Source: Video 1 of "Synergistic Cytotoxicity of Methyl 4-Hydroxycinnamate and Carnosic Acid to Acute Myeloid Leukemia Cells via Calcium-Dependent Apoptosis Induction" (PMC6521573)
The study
The authors treat cultured human acute myeloid leukemia cell lines (KG-1a, HL60, U937) and normal blood mononuclear cells with phenolic compounds, alone or in pairs, and test how they affect cell number, viability and cell death. The main pair here is methyl 4-hydroxycinnamate (MHC) plus carnosic acid (CA).

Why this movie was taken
It is the vehicle control for a companion movie of U937 cells given MHC+CA. The cells here received vehicle only. Images were taken in an IncuCyte S3 live-cell instrument (x200), once per hour for 24 h. The picture is greyscale, with no fluorescent marker described; one field, one panel. The printed clock runs from 0d 0h 0m to 1d 0h 0m. Scale bar 200 µm; field 0.51 x 0.39 mm. Cell area was the quantity followed in this type of recording.

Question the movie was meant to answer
What happens to the number, size and appearance of U937 cells over 24 h in vehicle alone, as a baseline for comparison with treated cells?

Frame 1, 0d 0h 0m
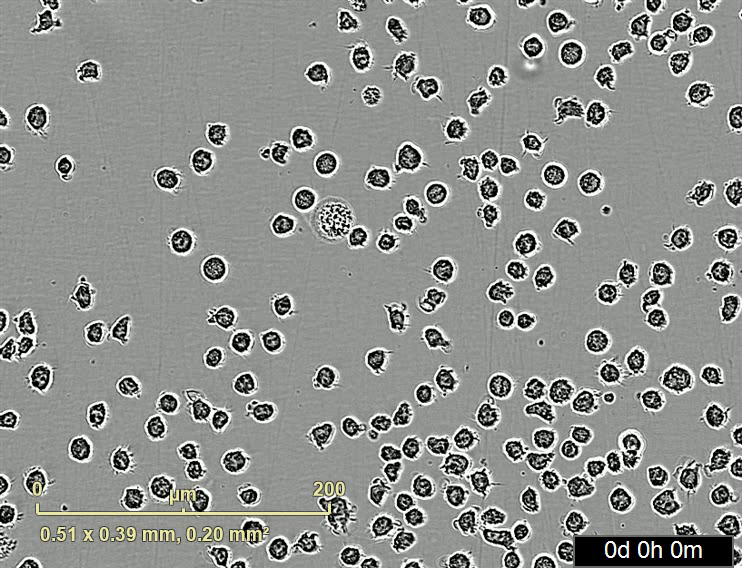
U937 cells are human monocyte-like leukemic blasts that grow loosely settled or in suspension, without forming a sheet. Their cortical actin continually builds and retracts ruffles, spikes and short protrusions. In culture they typically double in one to two days: each cell grows, rounds up, divides and leaves two smaller daughters. This vehicle-only culture tests whether that cycle of growth and division continues undisturbed, so that any swelling, shrinkage or loss seen with MHC+CA can be attributed to the compounds.

At the start, the population looks largely viable and active. Roughly 180 cells are scattered singly or in loose groups, leaving ample free space for expansion. Most are about 12–17 µm across, with sharp, phase-bright margins, and many bear spikes or are drawn out to one side, as expected of cells with a working actin cortex. Some are smooth and round, which could mean they are nearing mitosis or simply resting. A touching pair of small cells may be recent daughters, but one frame cannot show that.

A few cells differ. One about 30 µm wide, pale-edged and coarsely granular, is probably swollen and dying, though a giant, flattened cell is possible. Scattered small, dark bodies are probably remnants of dead cells, consistent with low background death.

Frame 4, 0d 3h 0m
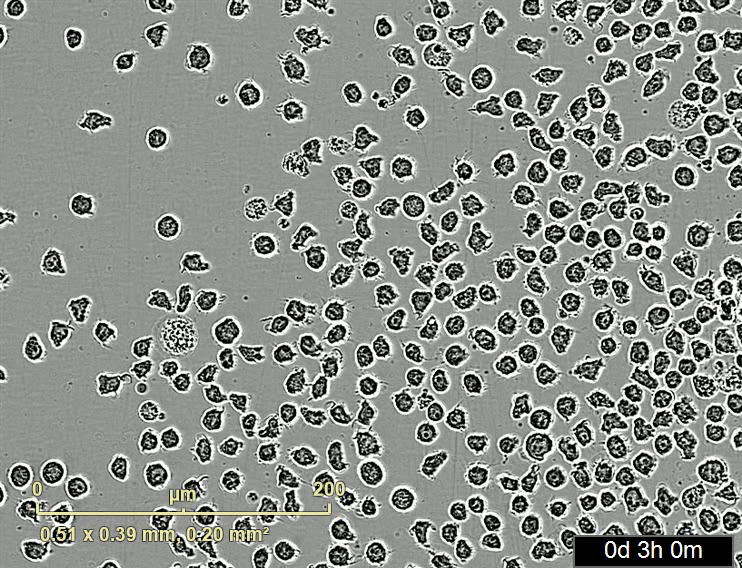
U937 cells are gathering in this part of the well much faster than they could multiply. The population rises from roughly 180 to about 310 in three hours, with crowding on one side and sparse cells opposite. With a doubling time of one to two days, division would add only a small fraction of that. Loosely held cells are probably being carried in by gentle medium flow, or settling from above. The giant granular body supports drift: relative to the plastic it moves about 20–25 µm in each of the first two hours and about 100 µm in the last, while its neighbours change. Small touching pairs may be daughters, but hourly images of moving cells cannot confirm this.

Most cells remain viable-looking, similar in size and spiky, and more are now wedge-shaped or elongated, consistent with active cortical actin. Several pale, granular, probably dead cells have appeared, either carried in or newly dead. The giant body has stayed about 30 µm wide, so it is better read as already dead or a stable giant cell than as actively swelling.

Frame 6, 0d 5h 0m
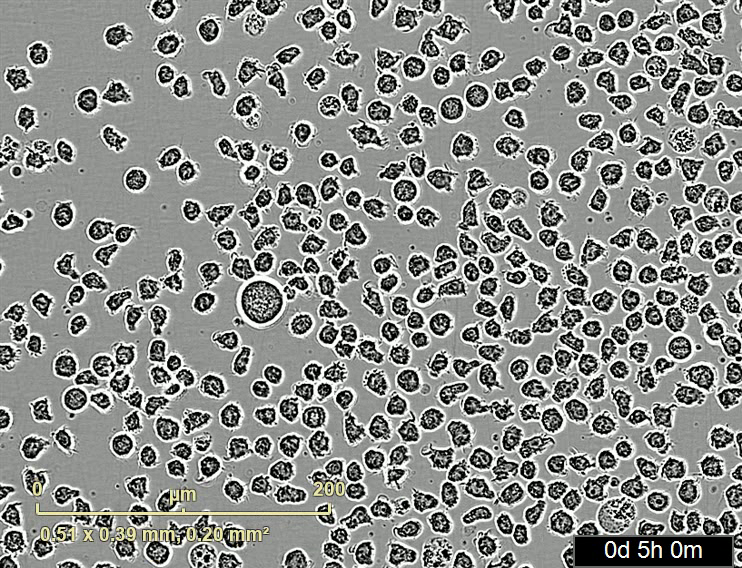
U937 cells keep collecting here and now spread into the formerly sparse side, with about 410 in view, roughly a third more than at 3 h. A gain this large in two hours still exceeds what division could supply, and neighbourhoods are reshuffled hour by hour, so drift or settling probably still dominates. The cell count therefore cannot yet be read as a growth rate.

Most cells remain about the same size, sharply bounded and spiky or wedge-shaped, so cortical actin remodelling appears undisturbed despite the crowding. A few are smooth and round; one on the crowded side has a faint central band that could be a metaphase plate, but no completed division can be followed.

A dense, smooth giant cell about 30 µm wide is now present, probably polyploid and perhaps rounded for mitosis. Its intact edge contrasts with the pale granular bodies, but it cannot be traced to the earlier giant. Those pale, probably dead cells remain a small minority, consistent with background death.

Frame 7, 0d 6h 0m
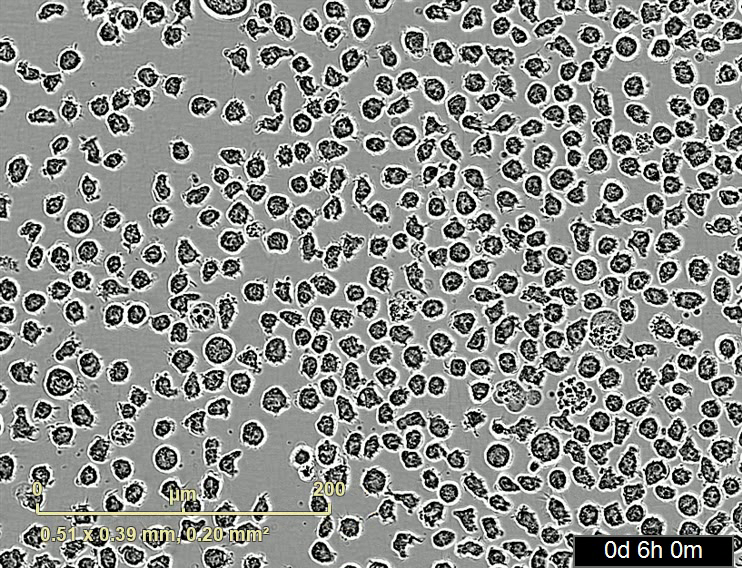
U937 cells are still being redistributed faster than they divide: they fill more of the formerly sparse side, and whole neighbourhoods have changed within the hour. A giant, smooth-edged cell now lies at the field's edge; if it is the one seen at 5 h, it moved about 200 µm, which favours bulk transport over crawling. Local crowding therefore still does not measure proliferation.

Death is more varied among the new arrivals. One cell is a cluster of dense, round bodies, suggesting apoptotic fragmentation. Nearby, a pale, granular cell carries large, clear blisters, more like membrane failure in late (secondary) necrosis. Neither process was seen to start here, so both cells may have drifted in already dying.

Their neighbours remain sharply bounded and spiky or elongated, so cortical actin still appears active. Several smooth, round cells about 18–22 µm wide may be approaching mitosis or be polyploid. The possible metaphase cell cannot be followed to division.

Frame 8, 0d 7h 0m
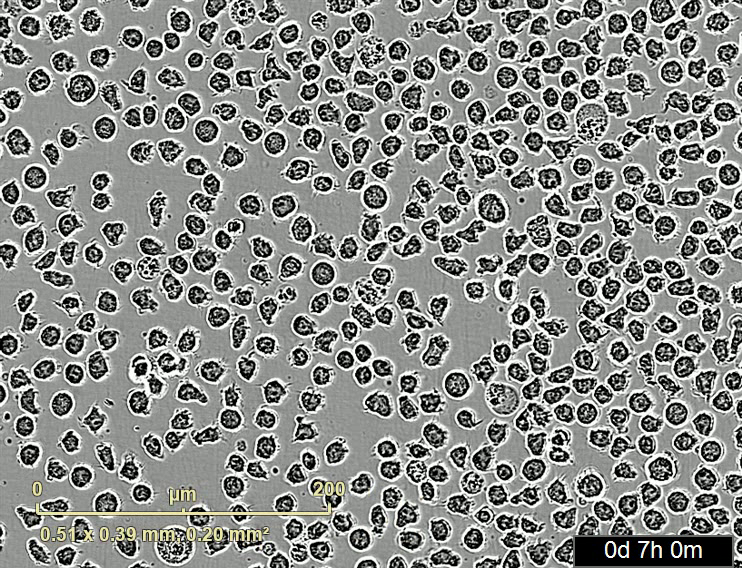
U937 remains that can no longer crawl behave in two different ways this hour. One pale cell, with a clear dome over coarse granules, reappears about 140 µm away, nearly as far and in the same direction as in the hour before. It almost certainly lacks the working cortex needed to crawl, so medium flow is the best explanation.

The blistered cell of 6 h has instead stayed put. At its spot, to within several micrometres, now sits a second domed body about 23–25 µm wide, with coarse granules and a dense mass on one side and a single smooth, clear dome on the other. The separate blisters have probably run together into one, as the membrane came away from the cell's collapsed contents in late (secondary) necrosis; one frame per hour leaves the fusion itself unseen. It must be stuck to the plastic. The apoptotic-looking cluster seen beside it at 6 h cannot be traced.

The population now occupies the formerly sparse side more fully, but the total barely rises, so the influx is slowing. A small round touching pair and a compact group of four could be recent daughters, but no parent can be followed.

Most cells remain sharply bounded, normal-sized and spiky or wedge-shaped, while pale granular cells remain a minority. The vehicle culture therefore shows no general swelling, shrinkage or wave of death.

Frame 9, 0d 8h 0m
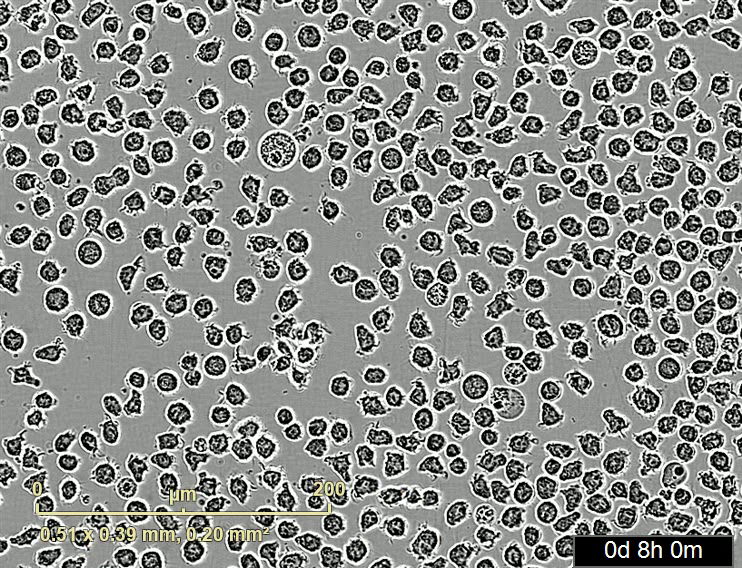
U937 cells are still being rearranged by movement, but the influx has stalled: numbers look flat or slightly lower, and wider gaps have opened through the centre. Cells can evidently leave the view as well as enter it, so the earlier rise was not sustained growth.

The domed corpse that took shape by 7 h has not moved relative to the plastic, and its dense mass, granules and clear dome are recognisably the same, while the living cells around it have changed. It is about 25 µm wide. A dead body anchored like this gives a fixed mark against which the living cells can be seen to relocate; the other domed body, which was drifting, is no longer in view.

A two-lobed cell in the sparser half could be finishing cytokinesis, but two touching cells would look similar, and no parent can be traced.

A giant round cell about 26 µm wide contains coarse granules or vacuoles inside a sharp edge. It may be polyploid or degenerating. A small pale cell with a clear blister, and an irregular clump, may include dying cells, but pale cells remain a small minority. Most others keep their usual size and spiky or wedge-shaped margins, so cortical actin still appears active.

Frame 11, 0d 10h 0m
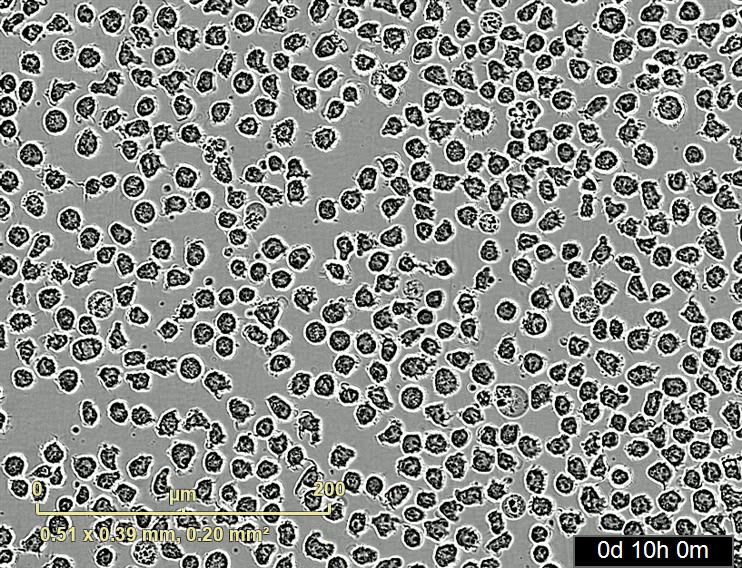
U937 cells are still trading places, and a fixed dead cell now shows that this is real movement across the well floor. The domed, granular, probably dead cell about 25 µm wide stays at the same point on the plastic for two more hours while every neighbour changes. It is stuck down, while looser living cells crawl or are carried past. It is not the body that drifted before 7 h, since both were in view then. Its unchanged size and dome fit a dead cell whose membrane failed earlier, no longer swelling.

Numbers are level or slightly up, which turnover through the view could explain as well as division. A large oval cell on the sparser side may contain separating chromosome bands, but this is uncertain. The 8 h giant cell is gone from view, its fate unknown.

A cluster of dense round bodies suggests apoptosis, and small pale granular cells may be slightly more frequent, still only a few percent. Most cells keep their size and spiky, actin-supported edges.

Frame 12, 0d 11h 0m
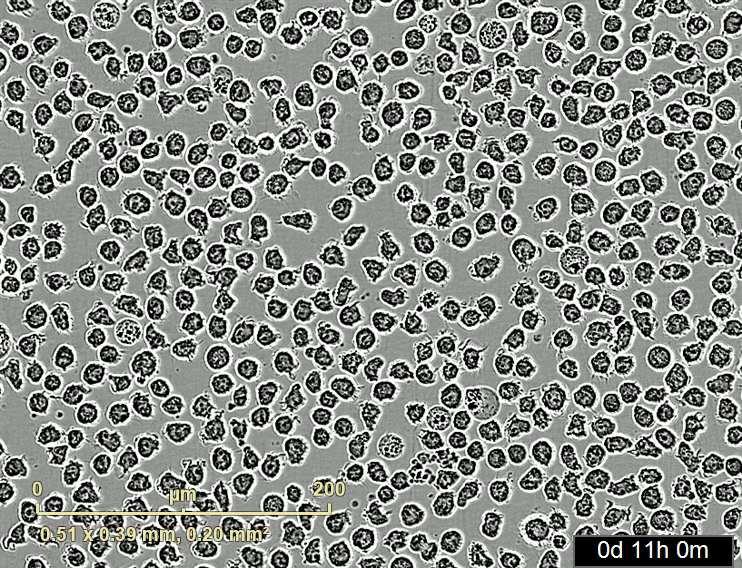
U937 cells continue to relocate over the well floor, and they now spread more evenly, partly filling the gaps on the sparser side. Numbers look level or slightly higher, but neighbourhoods have again changed within the hour, so exchange with cells outside the view could account for this as readily as division. The domed, probably dead cell keeps exactly its place relative to the scratches in the plastic (the camera returned about 20 µm off this hour), still with a clear dome beside coarse granules and a dense mass. It is therefore firmly anchored, and the crowding and movement of living cells around it do not dislodge it.

A patch of dense, round bodies about 30 µm across probably represents apoptotic fragments from one or more cells, though no parent was seen breaking up. Several round, coarsely vacuolated cells are probably degenerating, yet remain a small minority. The possible anaphase cell cannot be traced to daughters. Most cells keep their size, sharp margins and spikes, so vehicle causes no evident general damage.

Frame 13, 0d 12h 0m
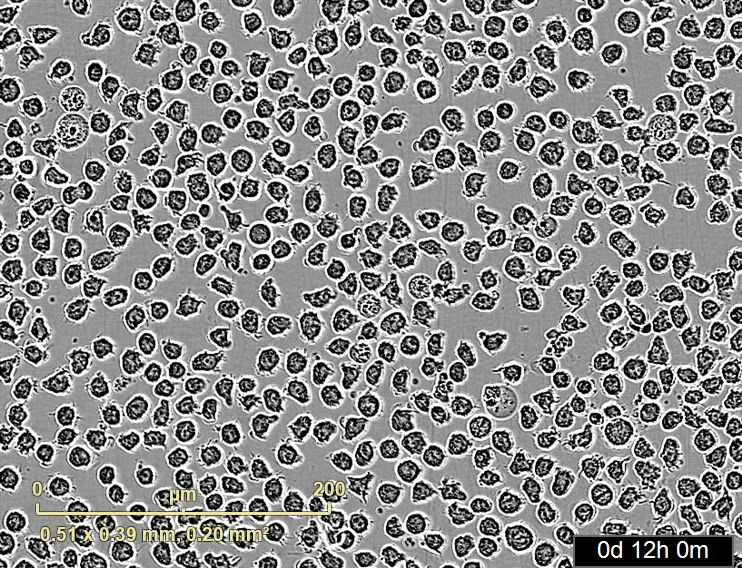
U937 cells keep reshuffling without an obvious change in number: neighbourhoods are replaced within the hour, and gaps open in new places as others fill. Exchange with cells outside the view still masks any growth by division.

The domed dead cell remains anchored to the plastic while living cells move past. It is still about 25 µm wide, and its granules, dense mass and clear dome keep nearly the arrangement they had at 8 h. A body that neither swells nor visibly disperses its coarse contents over four hours fits a late-necrotic remnant that has already reached a stable state.

A smooth dumbbell-shaped pair on the sparser side may be finishing cytokinesis, and an oval cell on the crowded side may be in anaphase, but neither has a traceable parent.

Round, coarsely vacuolated cells are about as common as an hour ago, so degeneration is not evidently spreading. The large apoptotic-looking patch has left its place; smaller clusters elsewhere cannot be linked to it. Most cells keep their usual size and spiky, actin-supported edges.

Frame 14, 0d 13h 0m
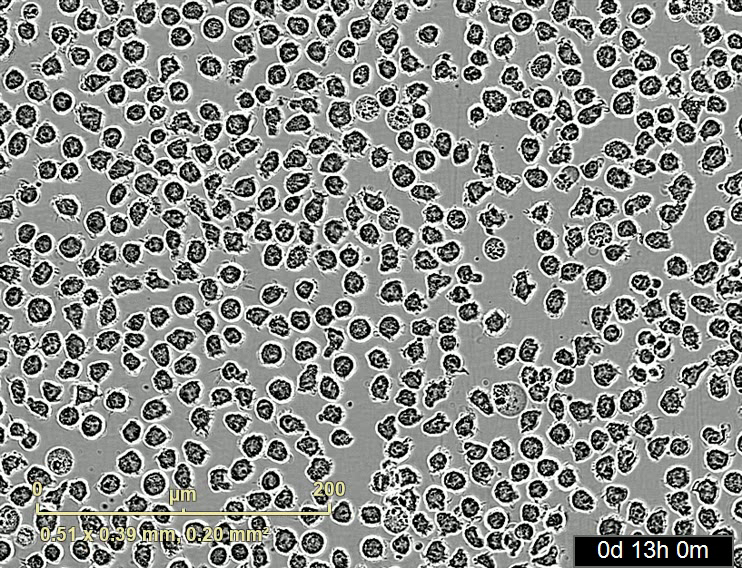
U937 cells are still exchanging places across the well floor, with no clear change in number or typical size. Neighbourhoods have again turned over within the hour, and a gap has opened beside the centre. The domed dead cell stays fixed to the plastic, about 25 µm wide, with its granules still gathered to one side of the clear dome. Its stillness beside so much turnover means that the living cells are moving over the floor themselves or being carried selectively.

Two compact clumps of bright-edged, round or vacuolated bodies now stand out, one on the sparser side and one near the lower edge. They are probably dying cells and apoptotic fragments stuck together, although some bodies may simply lie above the focal plane; no parent was seen breaking up. Pale granular cells remain a few percent. Smooth round cells near the centre could be approaching mitosis, but none shows a completed division. Most others keep sharp, spiky, actin-supported margins.

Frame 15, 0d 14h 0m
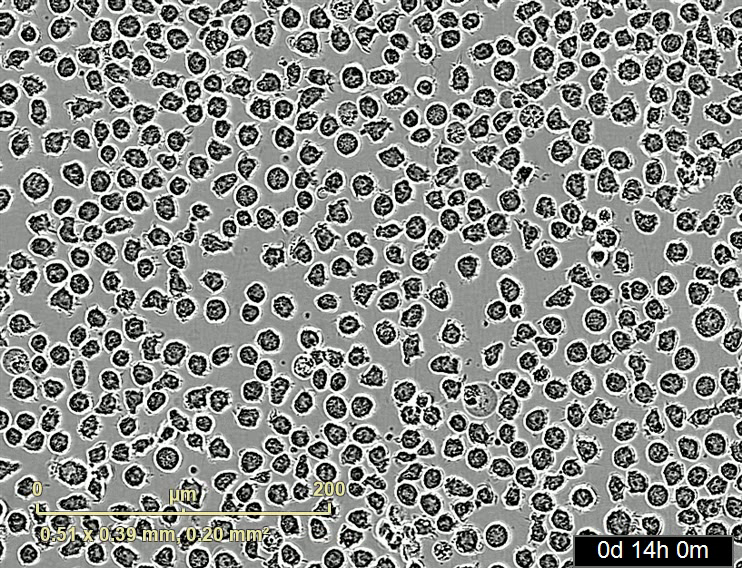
U937 cells keep changing neighbours across the well floor, with numbers level or slightly higher and gaps reopening left of centre, so exchange with cells outside the view still hides any growth by division. The domed dead cell has kept its place on the plastic, its outline and its coarse granules beneath a clear dome; the view as a whole is offset by about 20 µm this hour. The living layer is therefore turning over around an immobile corpse.

Two small, smooth, touching cells beside the central gap are plausible new daughters, slightly smaller than most neighbours, but no parent can be traced. A round, sharp-edged cell about 24 µm wide may be polyploid or preparing to divide.

Pale granular cells and irregular clumps, probably dying cells and fragments, remain a small minority. Most cells keep their usual size and spiky margins, so the vehicle still causes no evident general damage.

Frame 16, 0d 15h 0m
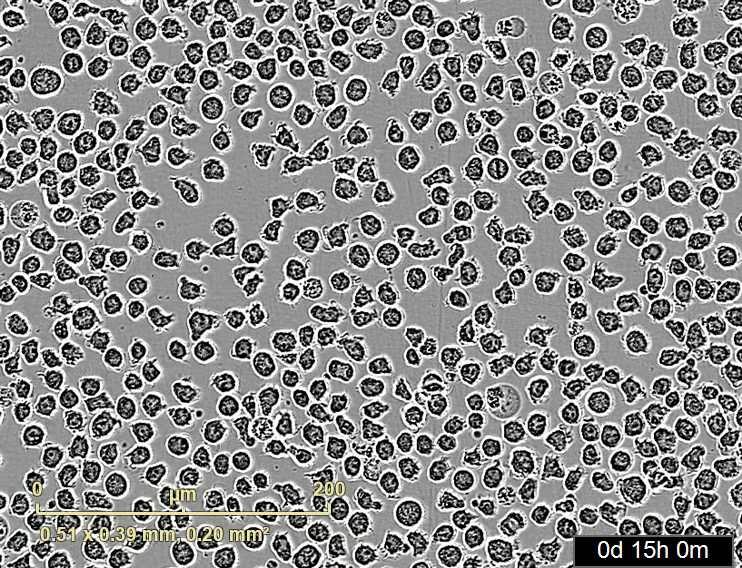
U937 cells keep being exchanged across the well floor with no clear net change in number: neighbours are replaced within the hour, the gap left of centre now reaches higher, and another has opened to the right of centre. Growth by division therefore remains hidden. The domed dead cell has still not moved on the plastic. Its width and its coarse granules beside a clear dome persist, as expected of a body that is no longer swelling, although its single dense mass is starting to look less compact. A smaller domed cell near the upper edge has probably also lost membrane integrity.

A smooth, round cell right of centre in the upper half carries a dark band across its middle, one of the better candidates for a metaphase plate so far, though chromosomes are unlabelled and no division can be followed. Several smooth cells about 20 µm wide may be nearing mitosis or polyploid. Pale granular cells remain a small minority, and most others keep their usual size and spiky, actin-supported margins.

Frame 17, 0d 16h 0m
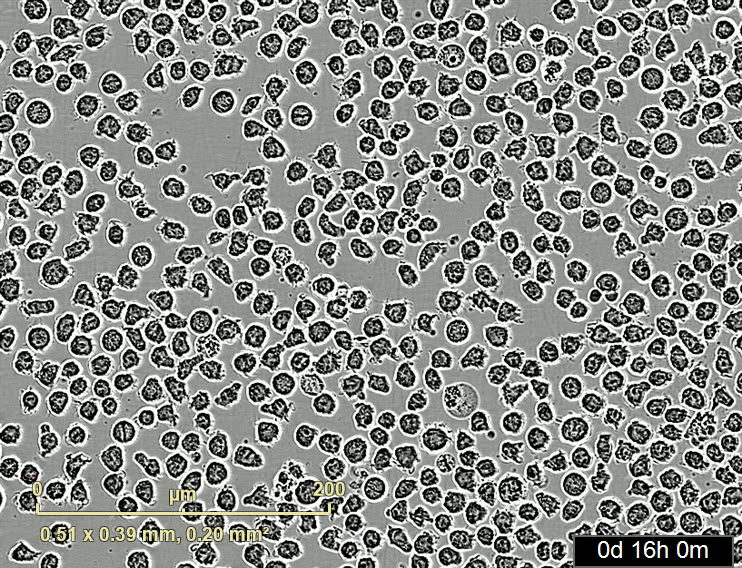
U937 cells remain healthy-looking but mobile across the well floor: neighbours have again been replaced within the hour, the open area in the upper left persists, and the lower half looks more crowded, with no clear net change in number. The domed dead cell is still anchored; the whole view, not the corpse, is offset by about 30 µm this hour. Its unchanged width and clear dome still argue against renewed swelling.

Two smooth, round cells, one in the upper left half and one toward the lower left, each carry a dark central band. Both are plausible metaphase cells, suggesting that the cycle continues in vehicle. Neither can be identified with the 15 h candidate, whose outcome is unknown.

A cell right of centre touches two small, dense, smooth bodies, more likely apoptotic fragments or shrunken cells than daughters because they are so small. Granular clumps persist, but most cells keep their normal size and spiky, actin-supported edges.

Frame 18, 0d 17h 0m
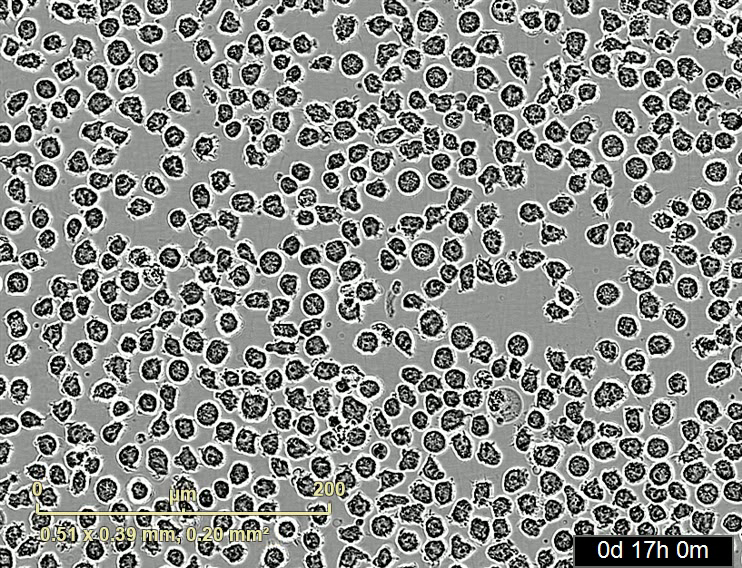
U937 cells continue through what look like division stages while still moving about the well floor. Neighbourhoods have again been replaced within the hour: the upper-left opening has partly filled and a wider gap has formed right of centre, without a clear change in number. The domed dead cell remains in place on the plastic, its width and dome unchanged; the apparent shift of about 30 µm is the view returning.

Where the upper metaphase candidate stood at 16 h, two touching cells now lie on either side of the old plate. They are plausible daughters, but they are not clearly smaller than their neighbours, and two passing cells could have met there. The lower candidate has no obvious daughters. Two waisted cells, one in the upper right half and one at the left edge, are plausible late divisions, although touching pairs could look similar.

A small, round cell in the lower half contains dense, dark masses, suggesting condensed apoptotic chromatin, and a nearby cluster has dark round bodies like apoptotic fragments. A thin, pale body near the centre is probably a cell remnant. Such cells remain a small minority; most others keep their usual size and spiky, actin-supported margins.

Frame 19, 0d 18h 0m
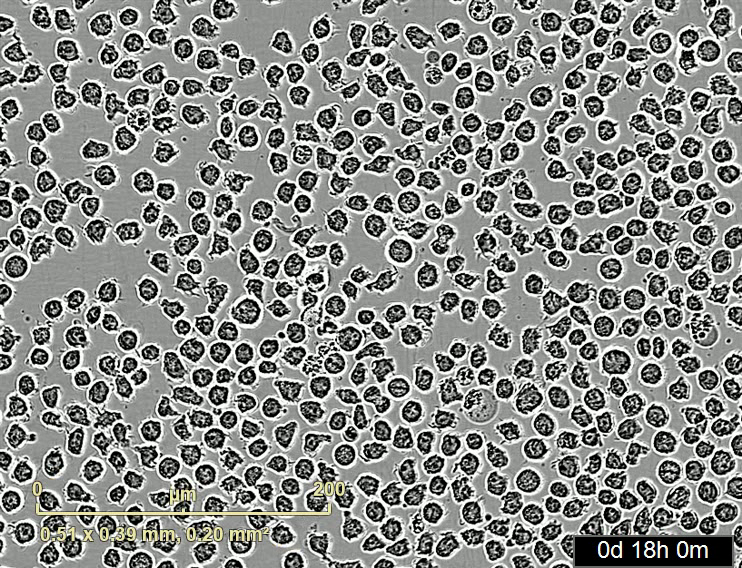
U937 cells keep circulating through this patch of the well floor, and they are becoming a little more numerous: about 535 are in view, some 6 % more than an hour ago. The opening right of centre has closed and a wider one now lies on the left, so exchange can explain the gain as well as division.

The large domed dead cell is still fixed to the plastic. A second granular, domed body, only partly visible at the edge an hour ago, has by contrast truly moved about 20 µm into view. It must be held more loosely, and could have been pushed by neighbours or carried by local flow.

A smooth, round cell below centre carries a sharp dark band between two clear zones, a strong candidate for metaphase. A two-lobed neighbour could be finishing division or be a touching pair, so cycling probably continues in vehicle, though no daughters can be traced.

The small cell with dense masses is probably the one still next to the large corpse, within a few micrometres of its 17 h spot, compact and unfragmented, consistent with slow apoptosis. Granular debris and pale, probably dead cells cluster near the centre, but most cells keep their usual size and spiky margins.

